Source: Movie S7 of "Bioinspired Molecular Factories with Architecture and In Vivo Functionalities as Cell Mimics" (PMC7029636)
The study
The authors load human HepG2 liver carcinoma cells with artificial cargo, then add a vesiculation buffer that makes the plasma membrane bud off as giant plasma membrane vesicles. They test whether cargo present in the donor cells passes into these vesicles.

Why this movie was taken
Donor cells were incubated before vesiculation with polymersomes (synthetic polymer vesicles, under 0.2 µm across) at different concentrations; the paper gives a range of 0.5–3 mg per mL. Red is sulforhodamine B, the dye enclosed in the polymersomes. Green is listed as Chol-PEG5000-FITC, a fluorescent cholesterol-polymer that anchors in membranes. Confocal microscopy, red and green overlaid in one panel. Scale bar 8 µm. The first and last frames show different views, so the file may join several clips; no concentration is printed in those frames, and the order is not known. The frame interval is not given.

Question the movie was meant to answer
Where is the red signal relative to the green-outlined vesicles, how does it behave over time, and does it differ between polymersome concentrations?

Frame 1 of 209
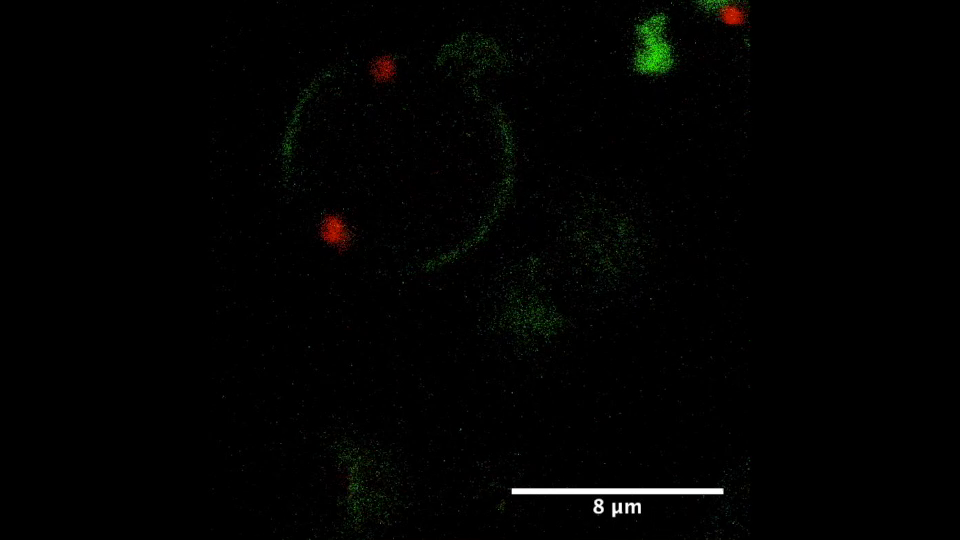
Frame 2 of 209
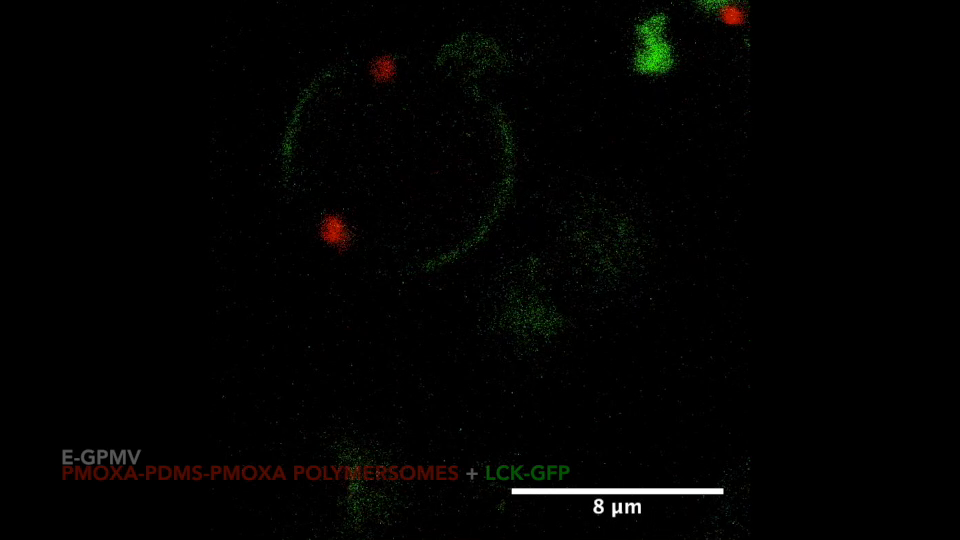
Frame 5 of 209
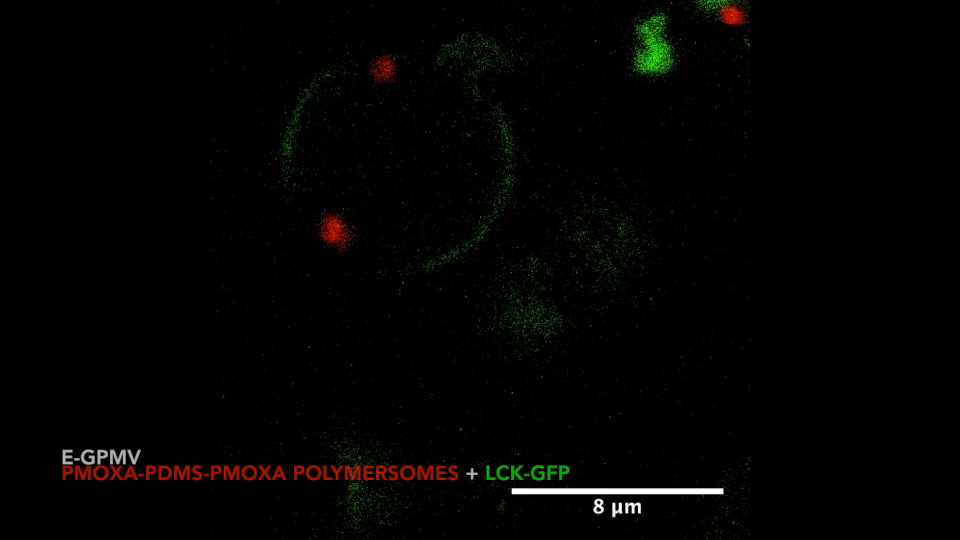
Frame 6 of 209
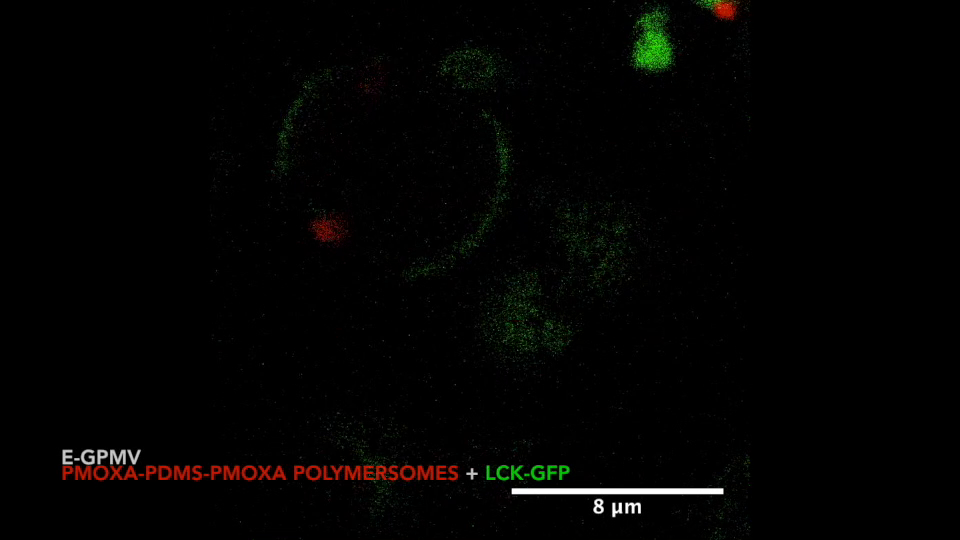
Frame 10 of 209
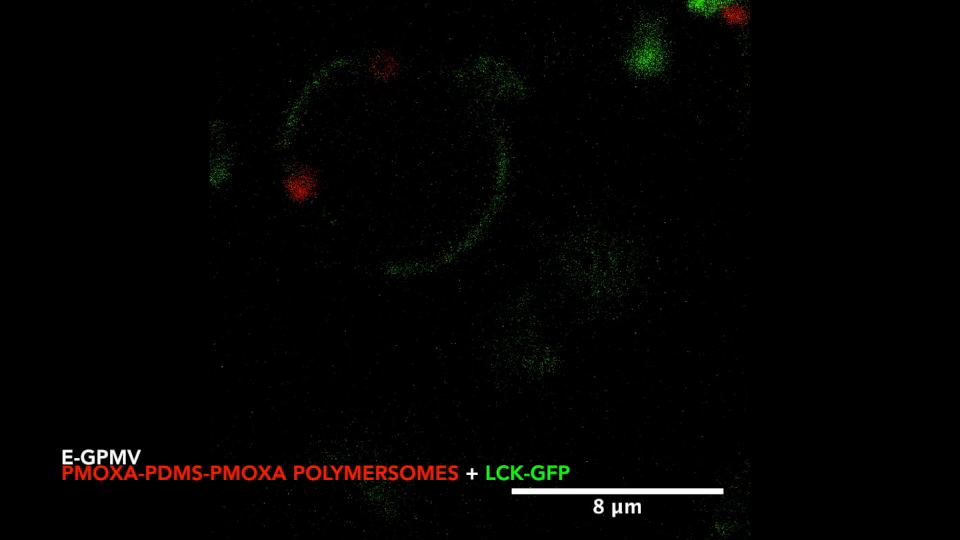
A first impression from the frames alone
Both polymersome cargoes tend to sit in the LCK-GFP-poor gaps of the membrane. Seen: the rim has two bright arcs separated by two gaps. At frame 1 the upper and lower clusters each lie beside a different gap. The lower cargo is in or beside the lower gap whenever it is sharp (frames 1-30, 96-137). The upper cluster lies in or at the edge of the upper gap in most sharp scans (1-30, 61-78, 137-167), even after that gap has moved around the vesicle. The exceptions are frames 36-54, when the rim looks nearly continuous at the upper cluster. Inference: the cargo may be linked to a membrane region poor in LCK-GFP, such as a lipid domain, a patch of former endosome or contact membrane, or a residual cortical patch that excludes the kinase anchor. Alternatively, contact with the cargo may displace LCK-GFP. The notes treat the gaps and the cargo tethering mostly as separate matters. With only two cargoes, chance co-location is possible.

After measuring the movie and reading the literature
Particles near dim membrane patches on one vesicle
In one cell-derived vesicle, apparently stored for seven days, two clumps of synthetic particles often sit in or at the edge of two patches where a membrane marker is dim, but two clumps on a single vesicle are too few to rule out chance.

The key tests are missing: no second membrane dye, no z-stack of this vesicle, no other gapped vesicle to count in the movies opened. The one chance test available is borderline. What follows concerns one vesicle and two clusters.

The dim sectors are there. Across 49 unique scans two sectors below 60% of mean green cover a third of the rim, and the pattern turns clockwise. Red-lit pixels were masked, so red light is not hiding green.

The pairing is partial: 28 of 42 sharp detections fall in a gap. The lower cluster accounts for 14 of 17, the upper for only 14 of 25. The upper sits on average at the gap's edge in early scans and near its middle later, but a preference for edges is not significant. The upper cluster drifts with its gap (p<0.001) but further than it; the lower shows no such link (p=0.93). Drifting together is expected of anything carried by a turning vesicle. Sliding each whole track around the rim gives joint p=0.053, or 0.026-0.078 across settings, with effectively two objects. Many lower detections lie inside the fitted rim, so attachment is not proved.

What the gaps are is untested. A fixed optical pattern fits poorly, since the upper gap turns and a neighbour is bright where this vesicle is dark. Displacement by cargo is unlikely: gaps are far wider than clusters, persist when none is detected, and in fresh vesicles green beside cargo is normal. Membrane domains are the simplest inference; cell-derived vesicles phase-separate when cooled. Focus and a nearby bleb may contribute.

Four fresh vesicles in another movie have no gaps, so they cannot test the preference, and the pairing repeats in none of the five movies opened.

The source paper changes the context. Figure S12E looks like this same scan, captioned as stored for seven days with Lck-GFP, so the file is apparently Movie S6. Age could matter to gaps and cargo, which is untested. Figure 4B, another vesicle, has spots at its dim arc in three planes and interior spots in others. Figure 3A has spots on a largely continuous rim. The passages read mention a slight membrane interaction but no gaps.

Verdict: real gaps, partial co-location, preference not established. Many stored and fresh vesicles, with a uniform dye, a domain marker and z-stacks, would settle it.

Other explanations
1. Chance co-location plus turning of the vesicle. For: gaps cover 33% of rim, joint p 0.026-0.078, n=2. Against: both clusters are near gaps; Figure 4B shows another vesicle with spots at its dim arc. About 60%.
2. Cargo prefers Lck-GFP-poor membrane. For: 14/17 lower, 14/25 upper in gap; Figure 4B planes 14, 17, 19. Against: 14 of 42 detections outside; Figure 4B also has interior spots in planes 15, 16, 17, 20, 21; Figure 3A shows two spots on a largely continuous rim. A preference for the border specifically is not significant. About 20%.
3. Contact displaces Lck-GFP. Against: gaps span tens of degrees and persist in frames 173-207 with no cluster detected; in fresh vesicles green beside cargo is 0.97-1.05 of normal. About 5%.
4. Fixed optical effect (polarised excitation, scan direction). Against: upper gap turns; neighbour is bright where main is dark. The lower gap moves less, so a partial contribution is possible. About 5%.
5. Focus, or shading by neighbours and a bleb near the upper gap. For: the rim is more complete in frames 36-61. Not excluded as a contributor; about 10%.
6. Red display suppressing green. Red-lit angles were masked and the gaps are far wider than the spots. Not favoured.

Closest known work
Nearest opened paper apart from the source: PMC6176950 (opened by passages). Cell-derived plasma membrane vesicles cooled below ambient temperature show large Lo/Ld separation in about 80%. Same: large marker-poor arcs. Differs: mast cells, cholera toxin marker, cooling, no cargo. Left as new: only the pairing of internal polymersomes with marker-poor sectors, seen on 1 vesicle and not beyond chance.
PMC7029636 (source, opened by passages): membrane-side polymersomes; pairing pictured, not discussed in passages read.
PMC10797634, PMC8113881 (not opened): domains and protein partitioning in cell-derived vesicles.
PMC4311713 (not opened): silica particle uptake by giant lipid vesicles depends on membrane state; different particle and membrane.
PMC3565373 (not opened): theory of adhesion partitioning membranes.
Six searches listed no abstract reporting internal polymersomes sorting to a marker-poor domain.

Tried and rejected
Red-display artefact: masked, gaps remain. Fixed optical pattern: upper gap turns, neighbour differs. Local displacement: not seen in fresh vesicles. Border preference: tested and not significant. Sensitivity to settings: joint p 0.026-0.078, so the result depends on analysis choices. The near-versus-far dip in the main movie (23 of 25 upper, 15 of 17 lower) was not used as evidence of displacement, because the cargo already lies near a broad gap. First fits for other4 missed the vesicles; a check replaces them. Neighbour fits at frames 96-117 failed and were ignored. Red detections on two fresh vesicles cluster where neighbours touch and could belong to either. Not possible here: second membrane dye, domain marker, z-stack of this vesicle, more vesicles.

